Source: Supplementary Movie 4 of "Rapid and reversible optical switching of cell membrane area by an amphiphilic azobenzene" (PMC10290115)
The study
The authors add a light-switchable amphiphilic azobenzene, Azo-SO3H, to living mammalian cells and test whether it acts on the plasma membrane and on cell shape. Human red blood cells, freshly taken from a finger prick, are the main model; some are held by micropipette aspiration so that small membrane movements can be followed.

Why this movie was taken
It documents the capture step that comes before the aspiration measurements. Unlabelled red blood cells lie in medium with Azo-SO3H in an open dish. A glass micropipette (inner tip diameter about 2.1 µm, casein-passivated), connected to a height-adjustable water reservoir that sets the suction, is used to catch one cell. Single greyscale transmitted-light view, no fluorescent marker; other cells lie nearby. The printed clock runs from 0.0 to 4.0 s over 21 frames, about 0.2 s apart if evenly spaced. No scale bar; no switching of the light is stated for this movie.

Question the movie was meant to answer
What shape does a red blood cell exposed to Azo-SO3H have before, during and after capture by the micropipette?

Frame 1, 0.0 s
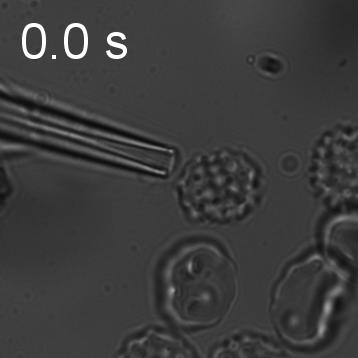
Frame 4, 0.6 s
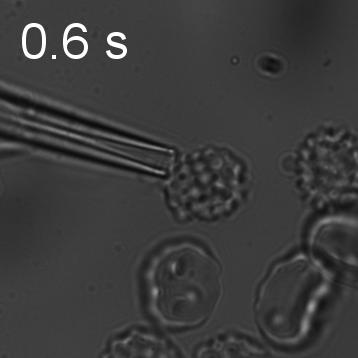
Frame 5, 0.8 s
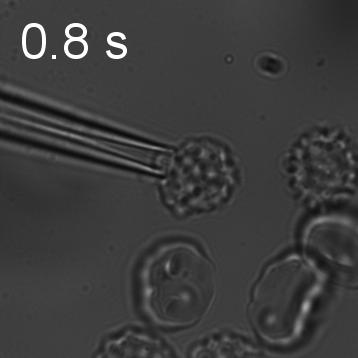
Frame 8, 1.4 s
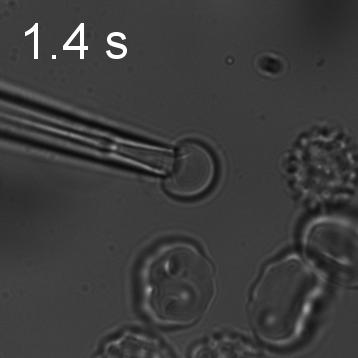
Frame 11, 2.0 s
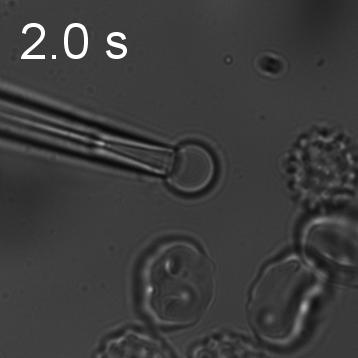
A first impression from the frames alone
Spicules vanish while the cell still has slack, so their loss does not need a fully taut membrane. The frames show an order: fine bumps at 0.8 s, coarser folds at 1.0 s, then at 1.2 s a smooth body that is still flattened, lopsided and creased beside the mouth. It becomes nearly spherical only by about 1.6 s. A creased, non-spherical body is unlikely to carry high uniform tension, so short-scale crenation seems to be erased before the large-scale slack is used up. This qualifies the notes' view that tension across the whole membrane pulls the spicules flat. Inference: low tension may be enough, or stretching and shear of the spectrin network may remove them. The outward-curved tongue may also take up part of the outer-leaflet excess that had favoured spicules.

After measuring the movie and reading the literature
Spiky red cell's rim smooths before it rounds
In the one capture filmed, a spiky red blood cell sucked into a glass pipette has a smooth outer rim while it is still flattened and creased and has drawn in only about half of its final membrane tongue; it becomes round a few tenths of a second later.

What cannot be tested comes first. No pressure or tension is given for this capture, there is one cell, and the order rests on two frames 0.2 s apart. The claim that low tension is enough is therefore inference.

What is seen, in 1 of 1 captured cells: a red cell covered in bumps touches the pipette and within about 0.6 s becomes nearly a smooth ball with a long tongue. The front rim loses its roughness first: 2.4, 0.63 and 0.21 px RMS at 0.8, 1.0 and 1.2 s, against mostly 0.09-0.17 px later. At 1.2 s the body is still flattened (axial/lateral 0.69, final about 0.85), creased at the mouth, and its tongue is at 56 % of final length. The neighbouring spiky cell keeps its texture, which argues against a focus or lighting change.

What speaks against a clean reading: the interior is not clear at 1.2 s. Disc SD is 8.8 against 3.2 one frame later, and fine-band SD has dropped only from 5.4 to 4.2. By eye the remainder is creases, but no measurement separates these from leftover bumps. The safer statement uses both frames: rim smooth by 1.2 s, interior away from the mouth smooth by 1.4 s (1.1), body round at about 1.6 s. Smoothing and rounding overlap. The 'coarser folds' at 1.0 s were not upheld, and lopsidedness at 1.2 s is slight.

The cause is untested. A modest tension plus skeletal stretch towards the mouth is the likeliest reading (about 60 %). The paper's later aspirations used about 1e-5 N/m, by established values comparable to skeletal shear stiffness and far below area-stretch stiffness. That fits with flattening bumps without stretching area, but spare area is not the same as zero tension, and the round end state may itself be at low tension. So the finding does not contradict tension pulling the spikes flat. Uptake of outer-leaflet surplus by the tongue may contribute. My area and volume budget drifted and gives no support.

The source paper prints this capture as Supplementary Fig. 12, including the 1.2 s shape, and says cells revert to a round shape on aspiration; it does not discuss the order. None of 3 other movies opened shows a capture. The nearest other paper opened, PMC9132841, simulates echinocytes whose spicules persist through a milder constriction. What is left as new is the timing in one cell: real, ordinary in kind, of modest interest.

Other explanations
1. The tongue takes up the outer-leaflet surplus (about 15 % as main cause; likely contributor). For: outward-curved tongue, about 17-31 um2 at 1.2 s depending on scale. Against: negative curvature at the neck offsets it; not separable from tension here.
2. Skeletal stretch alone, with little isotropic tension (about 10 %; overlaps the leading view, not separable).
3. Leftover bumps at 1.2 s on the upper or lower face, so that full smoothing comes nearer rounding (about 10 %). For: residual interior texture. Against: it looks like creases; at 1.4 s the far interior is clean while the body ratio is still 0.79, so the order would only shift by one frame.
4. Focus or motion blur (under 5 %). Against: sharp rim and creases at 1.2 s, later still frames remain smooth, neighbour unchanged.
5. Light switching or loss of compound (under 3 %). UV smooths free cells without suction (Movie 1), but the neighbour here stays spiky.

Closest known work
Nearest opened: PMC10290115 (source), same frames in Supplementary Fig. 12. Left as new: only the timing of rim smoothing against rounding and tongue length in that one cell.
PMC9132841 (opened): simulated echinocytes in shear and in a capillary narrowed to about 6.8 um; spicules persist after deformation. Differs: no suction, milder confinement, imposed reference shape. It cites Evans 1983 on buckling in pipette aspiration, a lead for the creases; not opened (the id I tried was not available).
PMC8964638 (opened): red-cell aspiration and calcium; cites Artmann 1997 (aspiration inducing echinocytes, the opposite direction), not opened.
PMC6096984 (opened): azobenzene-driven budding of giant vesicles; no skeleton, no spicules.
PMC4176636 (opened): no match for echinocyte or spicule terms.
PMC8564416 (abstract only): membrane area reservoirs recruited by tension in vesicles.
Ten searches found no paper timing spicule loss against rounding; older red-cell literature is poorly covered.

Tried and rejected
Whole-body threshold mask failed (holes in frames 1-6, nothing from frame 7); its areas, perimeters and bump counts were discarded. Full-outline ellipse fit was contaminated by a neighbour and inner spots in frames 1-5; replaced by a front-arc fit. Area and volume budget depends on the 0.073-0.09 um/px scale and a cylindrical tongue, and its volume drifts; used only for rough tongue area. Coarsening of folds at 1.0 s was not upheld. Texture rises again in frames 16-21 (far SD 3.0-6.0; fine SD 2.0-3.4); I read this as a fixed region meeting the drifting rim (centre offset to -3.1 px), since the rim stays smooth, but I did not re-measure in a moving region.

